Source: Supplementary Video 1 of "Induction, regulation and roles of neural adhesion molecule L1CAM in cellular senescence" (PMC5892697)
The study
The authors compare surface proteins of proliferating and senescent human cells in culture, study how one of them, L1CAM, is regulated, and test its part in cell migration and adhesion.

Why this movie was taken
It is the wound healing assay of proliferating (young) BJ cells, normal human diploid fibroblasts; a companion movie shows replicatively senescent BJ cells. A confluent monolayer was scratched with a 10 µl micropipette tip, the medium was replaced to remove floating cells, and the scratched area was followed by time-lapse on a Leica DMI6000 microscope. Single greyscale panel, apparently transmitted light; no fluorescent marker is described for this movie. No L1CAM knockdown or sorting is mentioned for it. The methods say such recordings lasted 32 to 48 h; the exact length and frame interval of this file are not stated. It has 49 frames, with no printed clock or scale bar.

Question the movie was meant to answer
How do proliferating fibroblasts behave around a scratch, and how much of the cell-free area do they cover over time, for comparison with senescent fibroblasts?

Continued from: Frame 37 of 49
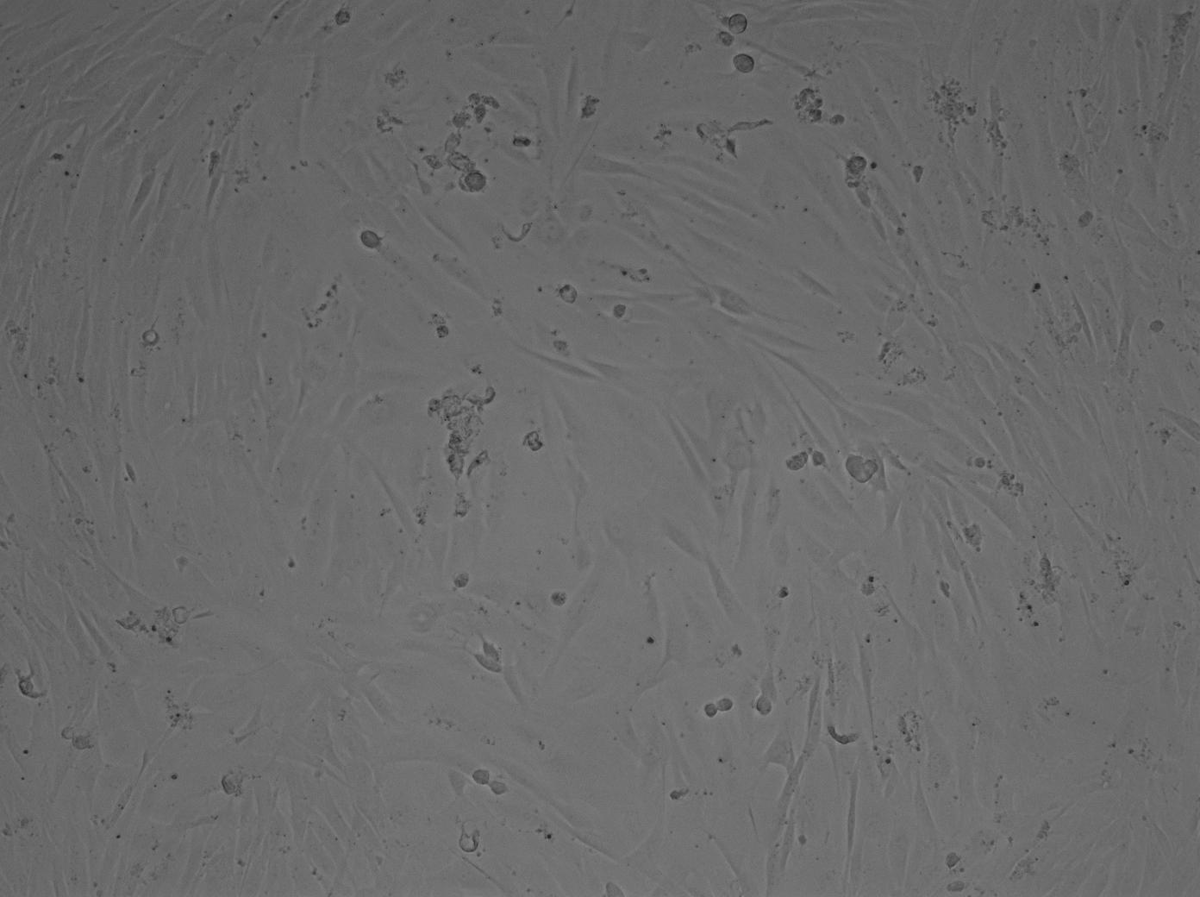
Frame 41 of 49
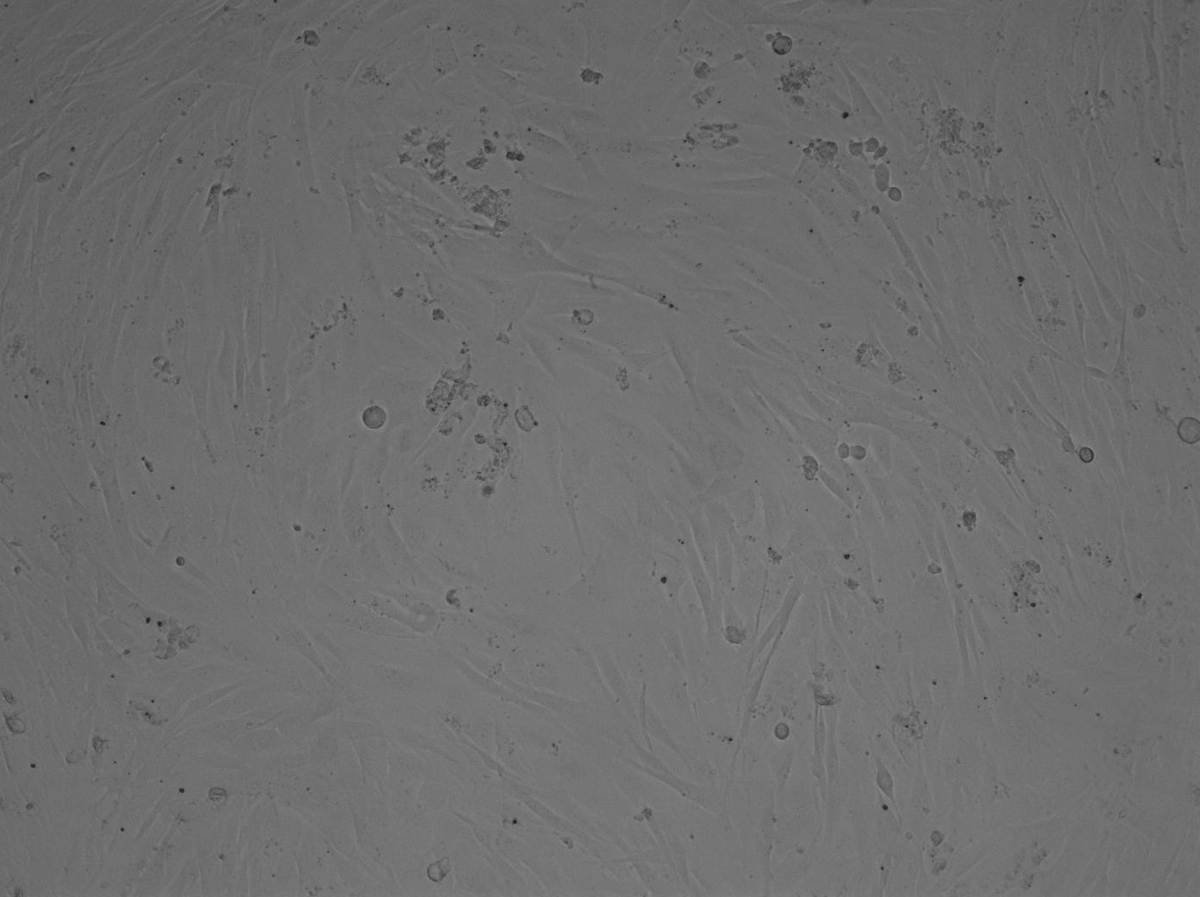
The fibroblasts keep renewing a nearly closed layer, now with signs of cell loss as well as division. Above the remaining gap, a sphere becomes a touching pair and then slender spindles in neighbouring positions, consistent with cytokinesis and re-spreading within about two frame intervals. Beside the gap's debris, an oval, sharply outlined cell emerges from the flat layer and is a smooth sphere one frame later, probably entering mitosis; no cleavage is visible yet. A nucleated spindle in the upper former lane also gathers into a compact body with short processes, but only flat spindles follow, so division and simple contraction both fit.

In the upper debris, a persistent dark sphere turns granular, then gives way to scattered particles. It may be a dying cell breaking apart, though disturbed debris could look similar. The large two-lobed cell is replaced by spindles within one frame, supporting division.

Long cells align around the sparse patch without filling it, so crowding may now be limiting crawling.

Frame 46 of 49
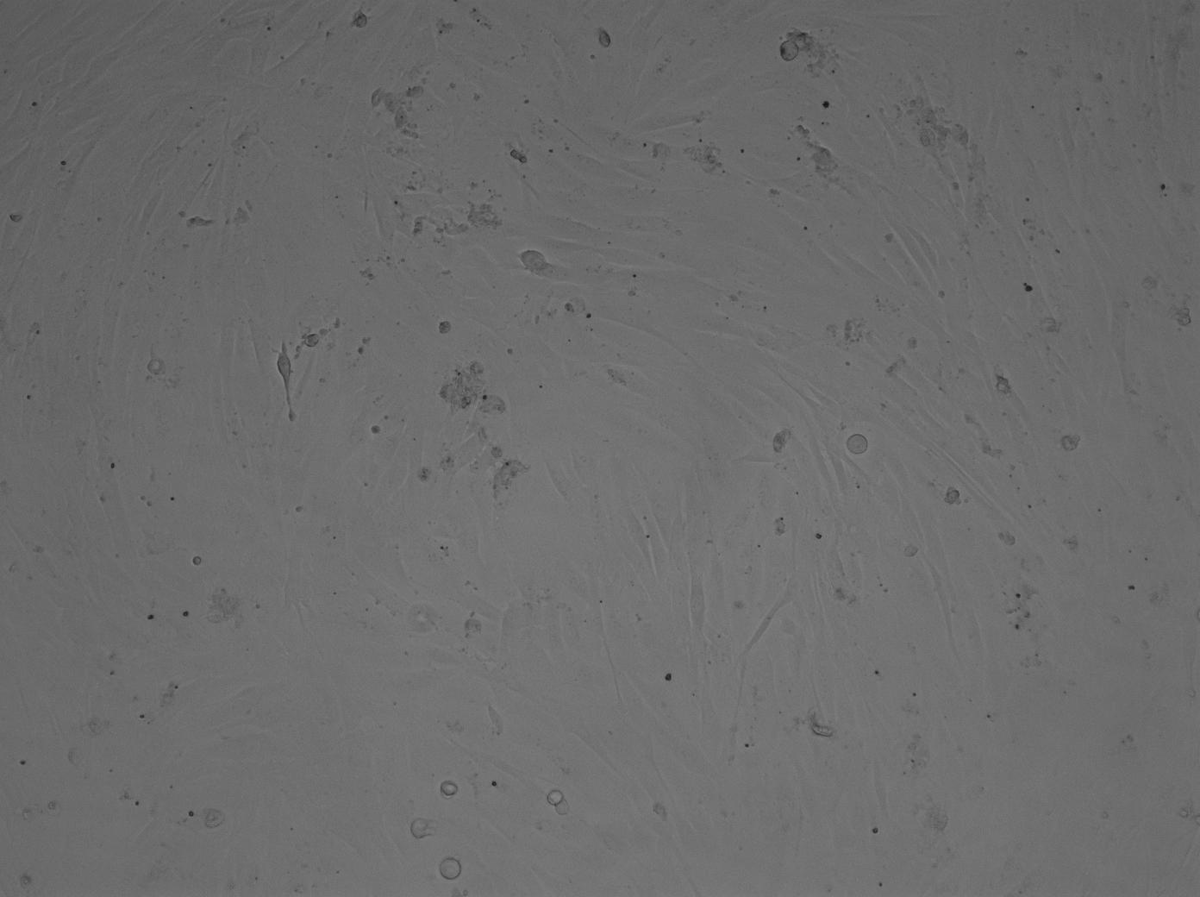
The fibroblasts are now maintaining a nearly closed layer, and one cell in the upper former lane gives the clearest division of the movie. A flat cell gathers into a compact body still tethered by long processes at both ends, becomes a smooth oval, then two touching bodies, all on consecutive frames. By the end a compact body with a flattening side remains, probably daughters beginning to re-spread. The tethers suggest that adhesions persist at the tips during rounding, perhaps helping daughters reoccupy the same track.

The sphere beside the gap's debris becomes irregular and merges with the flat layer, so it probably re-spread, though cleavage was not caught. Just below the debris, a thick, tailed cell stands out for one frame and then flattens out of view. I should therefore soften my reading of the sparse patch: very thin cells may already cover part of it.

Several spheres appear together low in the field, including one touching pair; they could be mitotic or settled cells. Net migration is slight.

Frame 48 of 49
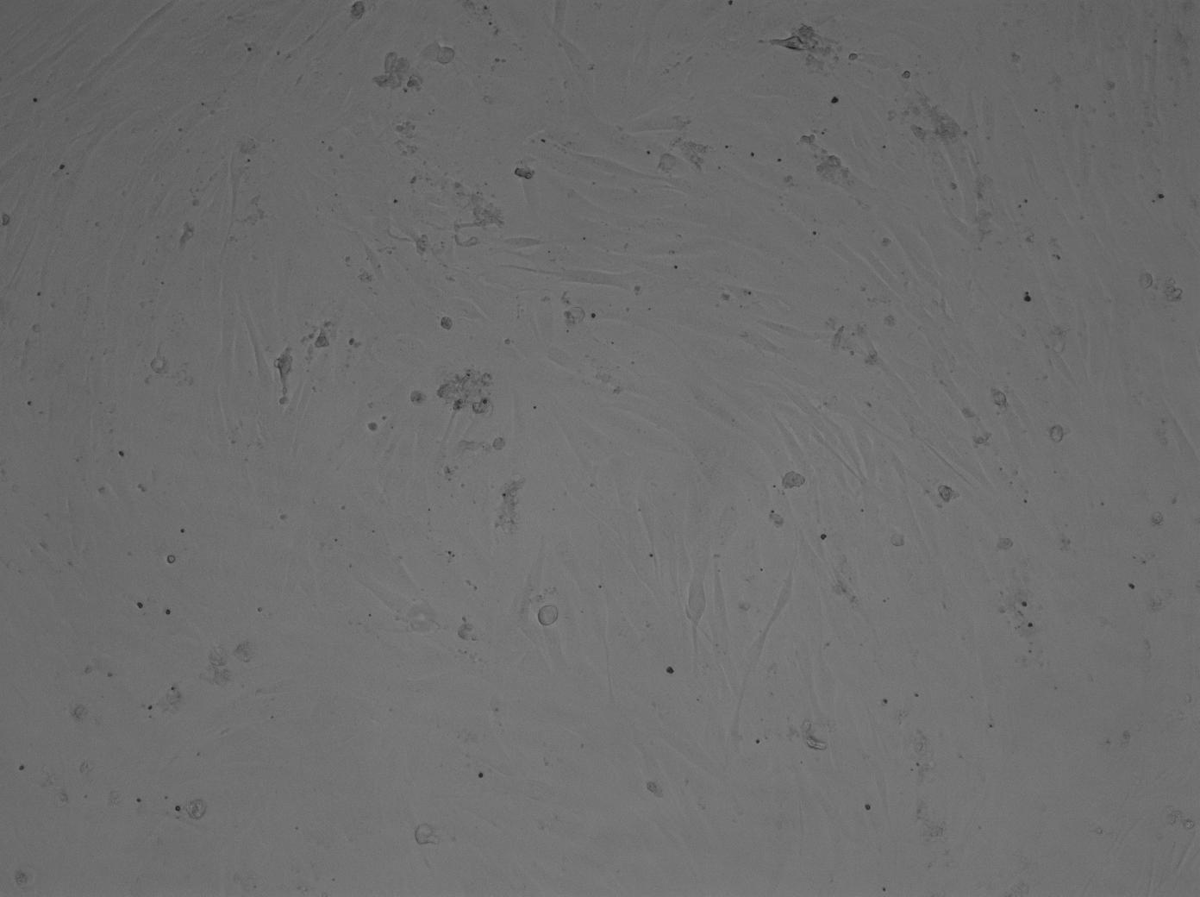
The daughters of the tethered cell complete their return to the layer, so the sequence from rounding to re-spreading can now be followed in one place. The compact body in the upper former lane is gone one frame later, and a long spindle lies there; by the end a shorter spindle sits beside it, parallel to the old tethers. This supports the idea that daughters rebuild adhesions along the parent's track, although neighbours lying the same way could also orient them.

Most of the spheres low in the field vanish within one frame, as does a large one farther up. With no splitting or new spindles traceable to them, I now think many were loose. Near the middle of the lower former lane, a faint flat cell is replaced by a sphere with a thin surround, either rounding for mitosis or a floating cell landing on it.

Slender cell outlines now run out from beneath the debris, strengthening the view that thin cells cover part of the sparse patch. Margins no longer advance, so the young cells are mainly turning over and aligning.

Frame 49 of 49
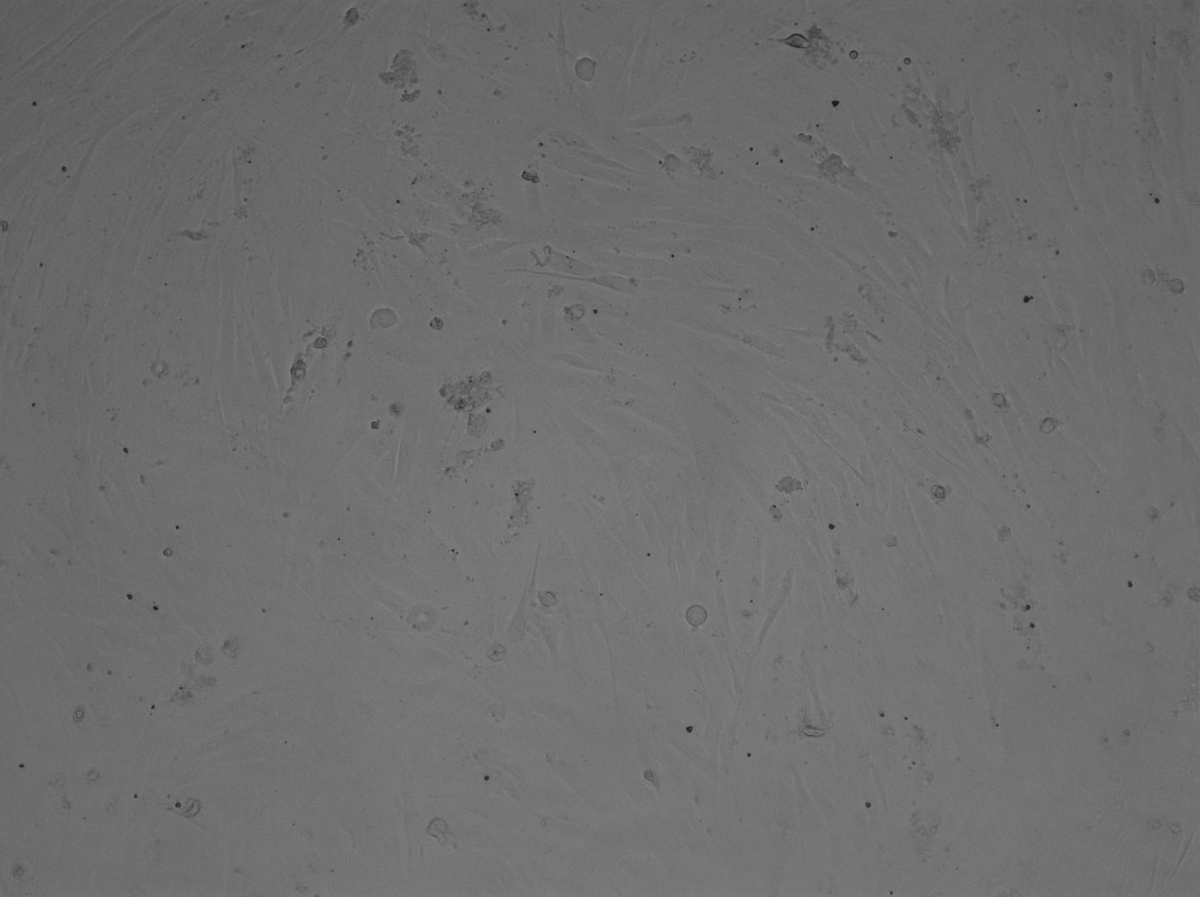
The young fibroblasts end the movie still cycling within a nearly closed layer. In the lower former lane, a nucleated spindle with long processes is replaced by a smooth sphere at the site of its body. That is probably mitotic rounding, as adhesions loosen and cortical actomyosin tension rises, although the movie stops before any cleavage.

The sphere with a thin surround now looks smaller and slightly displaced, beside a clear tapered spindle. A flat cell therefore probably lay beneath it all along, which favours my loose-cell reading over rounding. Two large pale spheres also appear in the upper field, with no parent cell traceable, so they may be floating.

A thin spindle now shows beside the main debris, again suggesting sparse cover there rather than bare dish. Over the recording, both margins moved inward at a nearly steady pace until the lane was a narrow strip, which points to crawling as the main cause of closure, while division added cells behind, at and inside the edge. Their shares cannot be separated here, and comparing closure with senescent cells needs the companion movie.

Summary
BJ fibroblasts close this wound as loosely connected individuals: freed of neighbours on one side, they probably push actin-driven fronts onto bare substrate, grip it and pull their bodies forward. If the 49 frames span the stated 32–48 h, each interval is about 40–60 min. Margin cells seem to re-spread after injury (frames 1–2), then both edges move inward about equally and at a nearly steady pace. The bare lane falls from about 43% of the field at frame 1 to 36% at frame 6, 30% at frame 10, 25% at frame 13 (8–12 h), 14% at frame 22, 11% at frame 25 (16–24 h) and 7% at frame 29. Scattered pioneers lead, lose ground and are joined by followers. The upper lane closes first (frames 25–29), the lower by about frame 33, where sharper focus also reveals thin cells. From frames 9–10, cells round up, cleave and re-spread; one at frame 12 shows what looks like a metaphase plate. Later divisions lie within the lane itself. After frame 37 (24–36 h) crowded cells align and turn over, with little net migration.

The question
The movie answers its own half clearly: proliferating fibroblasts polarise, crawl in from both margins and cover nearly all the cell-free area. Frames 1, 13 and 25 show the narrowing, frame 29 the near-closure of the upper lane, and frames 37–49 the nearly closed layer. Exact coverage remains uncertain because very thin cells are hard to see, especially beside the debris and as focus softens after frame 41. The senescent companion has only 13 frames. It starts with a lane of similar width; large, widely spaced cells enter singly, lie across mid-lane by its frames 7–8, and still leave gaps between them at its last frame. I saw no clear rounding-and-splitting sequence there, but its sampling may be about four times coarser. With no interval or scale for either file, closure speeds cannot be compared. Division probably contributes in the young cells, so a difference in closure could not be assigned to motility alone. Neither movie says anything direct about L1CAM.

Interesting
The healed lane does not restore the original cell pattern everywhere. Spindles first ran within about 15° of the wound's long axis. In frames 36–49 those filling the upper lane lie mostly crosswise, curving into neighbouring streams, while those in the lower lane lie nearer the wound axis. I am confident of this reorientation. A lasting alignment defect at the sparse patch is not supported: orientation singularities beside the debris in frames 36–40 are not found in frames 46–49, and debris may have caused them. Many wounds without debris would test it.

A dividing cell keeps long end processes while rounding, and two spindles later lie along that track (frames 42–48). In other cultured cells, retraction fibres guide daughters back into the mother's footprint [PMC7614879]; one good example here gives moderate confidence. Labelled integrin or paxillin, with laser cutting of the tethers, could test this.

Apparent divisions occur at the front and inside the lane (frames 25–37). Free space might promote cycling, but earlier divisions deep in the layer, fresh medium or simply the normal rate could explain them. Division is very likely, local stimulation unproven. EdU and histone-reporter mapping against unscratched, medium-changed controls would test it; mitomycin C would help isolate the migration component.

